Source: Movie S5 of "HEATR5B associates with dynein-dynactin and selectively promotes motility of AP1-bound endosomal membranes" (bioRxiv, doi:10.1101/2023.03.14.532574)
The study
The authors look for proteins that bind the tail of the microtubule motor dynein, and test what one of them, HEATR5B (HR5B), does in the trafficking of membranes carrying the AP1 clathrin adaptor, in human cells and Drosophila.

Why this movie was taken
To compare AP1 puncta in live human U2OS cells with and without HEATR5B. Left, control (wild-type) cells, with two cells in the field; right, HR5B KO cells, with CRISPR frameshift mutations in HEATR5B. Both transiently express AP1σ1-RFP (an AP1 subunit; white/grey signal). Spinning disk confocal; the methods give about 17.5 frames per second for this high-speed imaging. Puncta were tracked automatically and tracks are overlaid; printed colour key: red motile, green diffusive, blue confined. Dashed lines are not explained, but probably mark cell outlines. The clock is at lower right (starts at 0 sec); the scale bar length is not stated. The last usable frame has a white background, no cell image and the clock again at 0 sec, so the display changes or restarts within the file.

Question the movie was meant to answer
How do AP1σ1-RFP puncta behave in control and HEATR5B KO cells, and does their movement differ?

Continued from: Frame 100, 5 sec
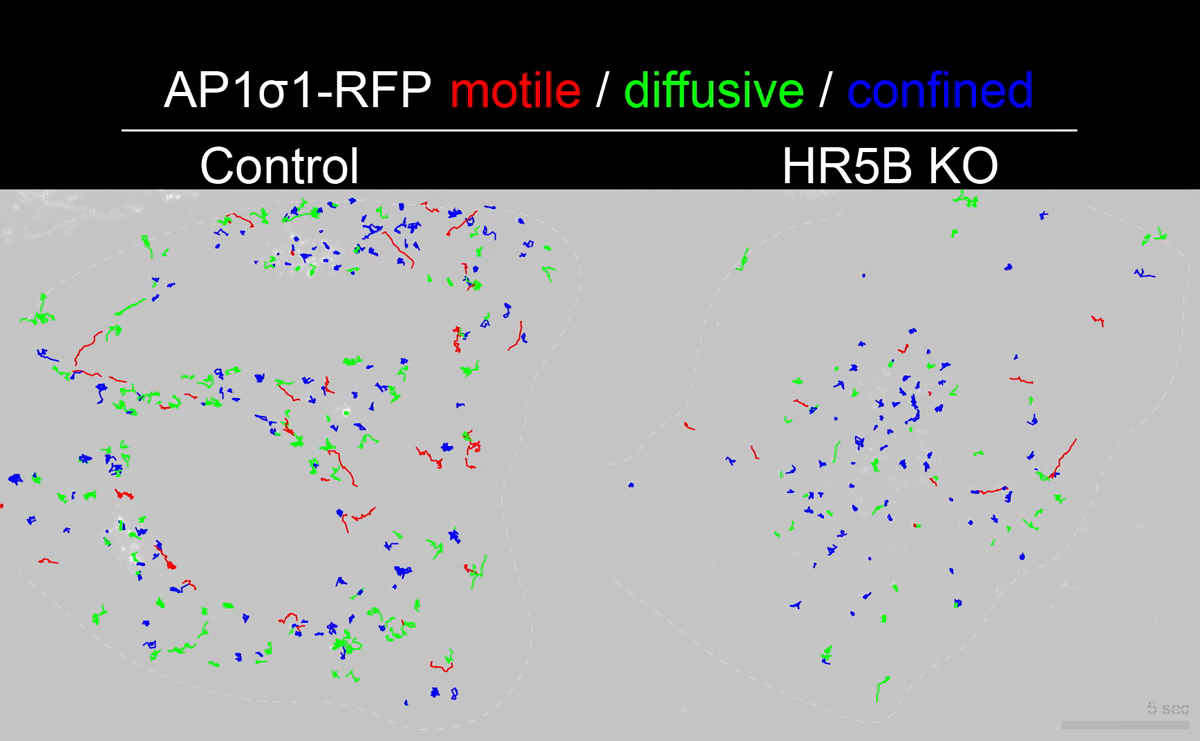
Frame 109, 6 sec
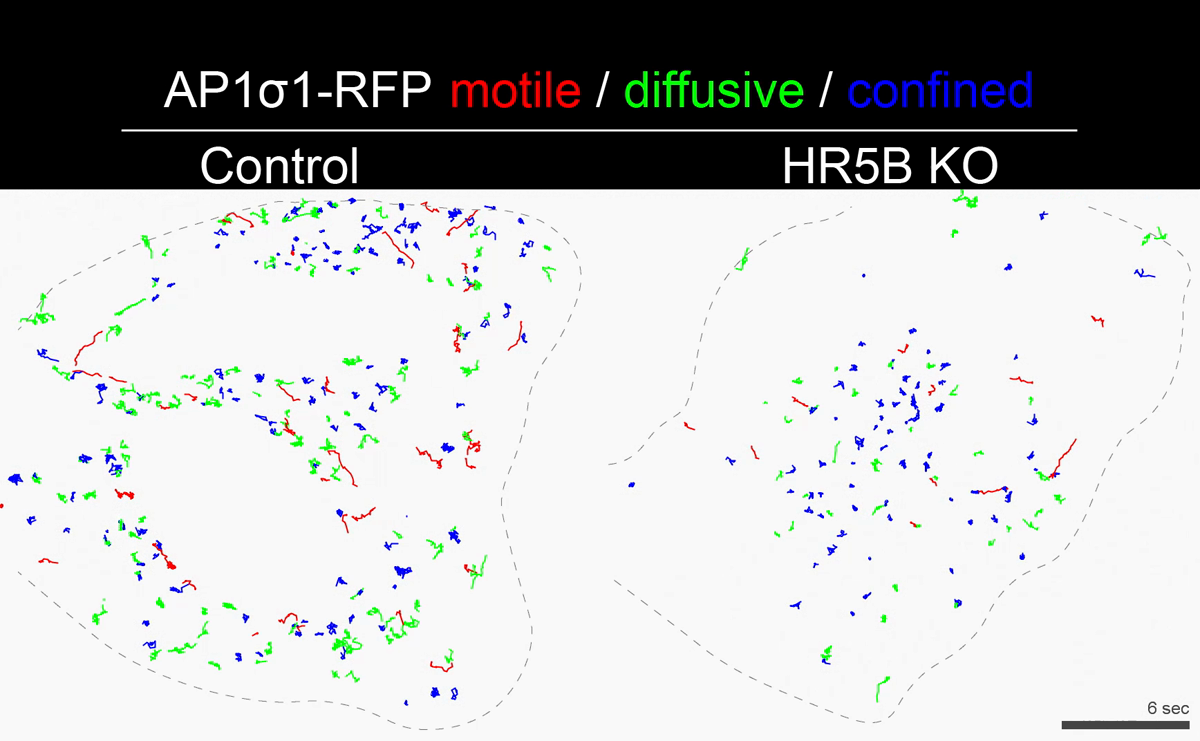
AP1 membranes mostly stay local over about half a second, with a few short motile steps in both genotypes. In the control, motile tracks that have just begun lengthen near the upper margin, below the lower nucleus and beside the upper one, and another small one starts. In the KO cell, a short, bent motile track grows within the juxtanuclear population, the earlier outward track beside it extends slightly, and a diffusive one lengthens at its edge. Juxtanuclear AP1 can therefore still make brief steps without HEATR5B. Neither genotype adds a long run, and the older long paths keep their length, although few tracks starting this late have lasted long enough to show one. The cell images are now almost white, so these late tracks cannot be checked against the puncta.

With the probable cell outlines now clear, control tracks surround both nuclei and come close to the margin in places, whereas most KO tracks sit centrally, with few in the broad outer cytoplasm. Poor outward delivery of AP1 carriers without HEATR5B could produce this, but so could a flatter cell or peripheral puncta too dim to track.

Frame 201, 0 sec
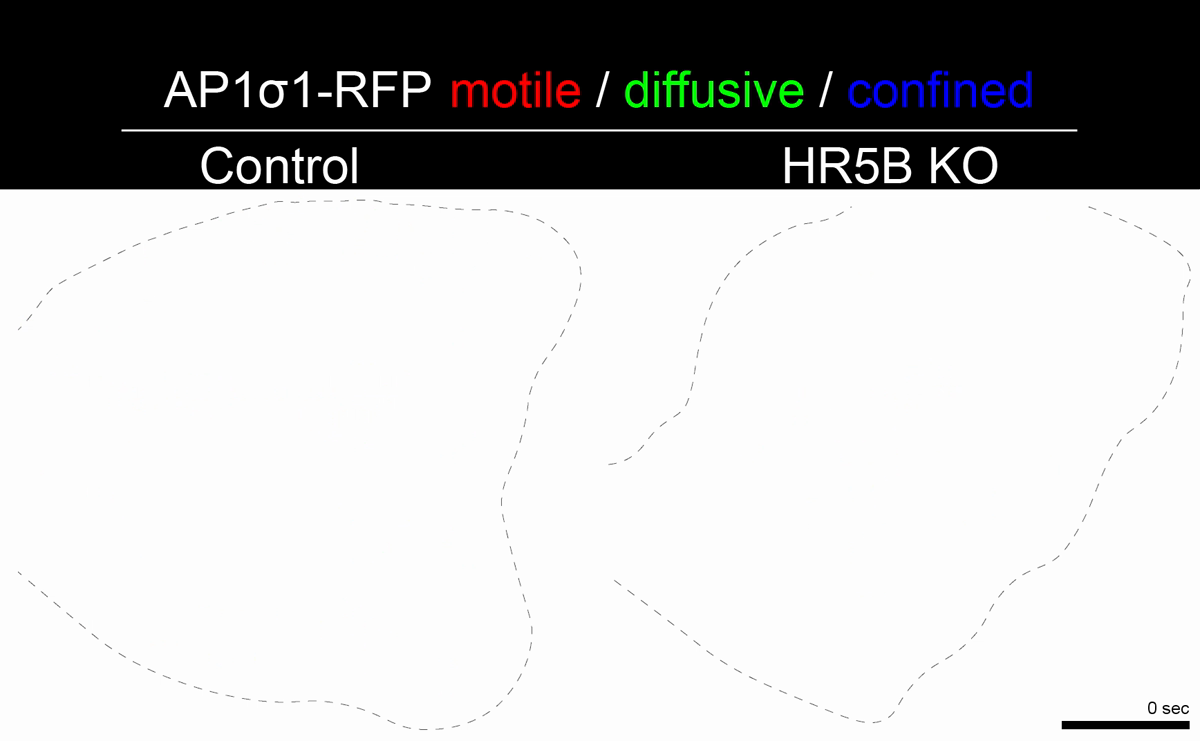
AP1 membranes keep up the same mostly local behaviour until the clock reaches about 11 sec, and then the display restarts with every track cleared. The empty outlines at 0 sec are therefore a reset, not loss of AP1 from membranes. In the control, about nine new motile tracks appear after 6 sec. Most are short, within or beside the juxtanuclear AP1 populations and along the lower nucleus, and the longest paths gain little. The KO cell adds mainly small diffusive or confined tracks, with one short new motile track near the edge of the juxtanuclear population. The cell images are already white, so the puncta behind these tracks cannot be seen.

The longer window keeps the same contrast. AP1 carriers in the control probably engage motors now and then even within crowded regions, and do so less often without HEATR5B. By the end, about one in six control tracks is motile against one in ten in the KO, a difference that could still arise by chance in so few cells. AP1 stayed on KO membranes while the cells could be seen, so a transport defect fits better than coat loss, though one dim KO cell cannot show which motor is affected.

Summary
AP1 coats membranes at the TGN and recycling endosomes. In other work, the carriers travel when they engage microtubule motors. At 0 sec, AP1σ1-RFP is on membranes in both genotypes: dense juxtanuclear clusters and scattered puncta in the two control cells, and a looser, dimmer juxtanuclear population with faint puncta in the KO cell. By about 1 sec, most puncta jostle locally or stay confined, while a minority run. Control AP1 makes long runs beside the upper nucleus early on, and new runs keep starting, including by 4 sec beside the upper cluster and from the central cluster along the lower nucleus. KO AP1 makes a few runs in the first two seconds, one long and inward from near the margin and one outward, then only short ones. Its juxtanuclear puncta stay mostly confined. From about 5 sec the display fades to white, which is not coat loss, while tracking continues to about 11 sec. Short motile tracks keep appearing in the control, with few in the KO. The display then resets and replays the same tracks without the cells, which adds no new data. The pattern fits carriers that engage motors intermittently, probably less often without HEATR5B.

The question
Partly answered. AP1 puncta in both genotypes are mostly confined or diffusive, with a motile minority. Counting separable track segments over about 11 s, 49 of 297 are motile in the control (16%) and 13 of 134 in the KO (10%), while confined ones make up 45% and 56%. Per cell that is about 25 motile segments against 13, from similar totals, so the control's second cell does not explain the whole difference. Control motile paths also reach farther: about a quarter are long, against one in the KO. The last frame before the reset shows this best, while the 0 sec image shows that AP1 remains on KO membranes. HEATR5B is therefore not strictly needed for AP1 recruitment or for every run, but probably promotes directed transport. The motile difference could still be chance (p about 0.07, treating segments as independent), overlapping tracks blur the counts, and the only KO cell is dim, so many cells are needed. KO runs go both inward and outward, and the movie does not identify the motor.

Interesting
1. KO AP1 is more often confined than control AP1, mainly in the juxtanuclear region; farther out, the class mixtures of the two genotypes are closer. HEATR5B might help carriers leave donor membranes, with other adaptors driving the remaining runs. Confidence is low, because the split depends on how the region is drawn and dim puncta are hard to track. Test by co-imaging TGN and endosome markers, rescuing with HEATR5B, and inhibiting dynein or depleting kinesins.

2. Several control runs follow the nuclear edges, and some paths converge or begin close to where others passed. Carriers may share perinuclear microtubule routes. I am moderately sure of the pattern, but not of its cause, since the nucleus also restricts where puncta can go. Test with labelled microtubules, plus-end markers to give polarity, and brief nocodazole treatment.

3. A neighbouring cell at the edge of the control field shows bright, looping, filament-like AP1σ1-RFP at 0 sec. This could be a tubular endosomal or TGN network, or mislocalization from high expression. The shape is clear but its identity is a guess. Test with endogenously tagged AP1 and organelle markers across expression levels.

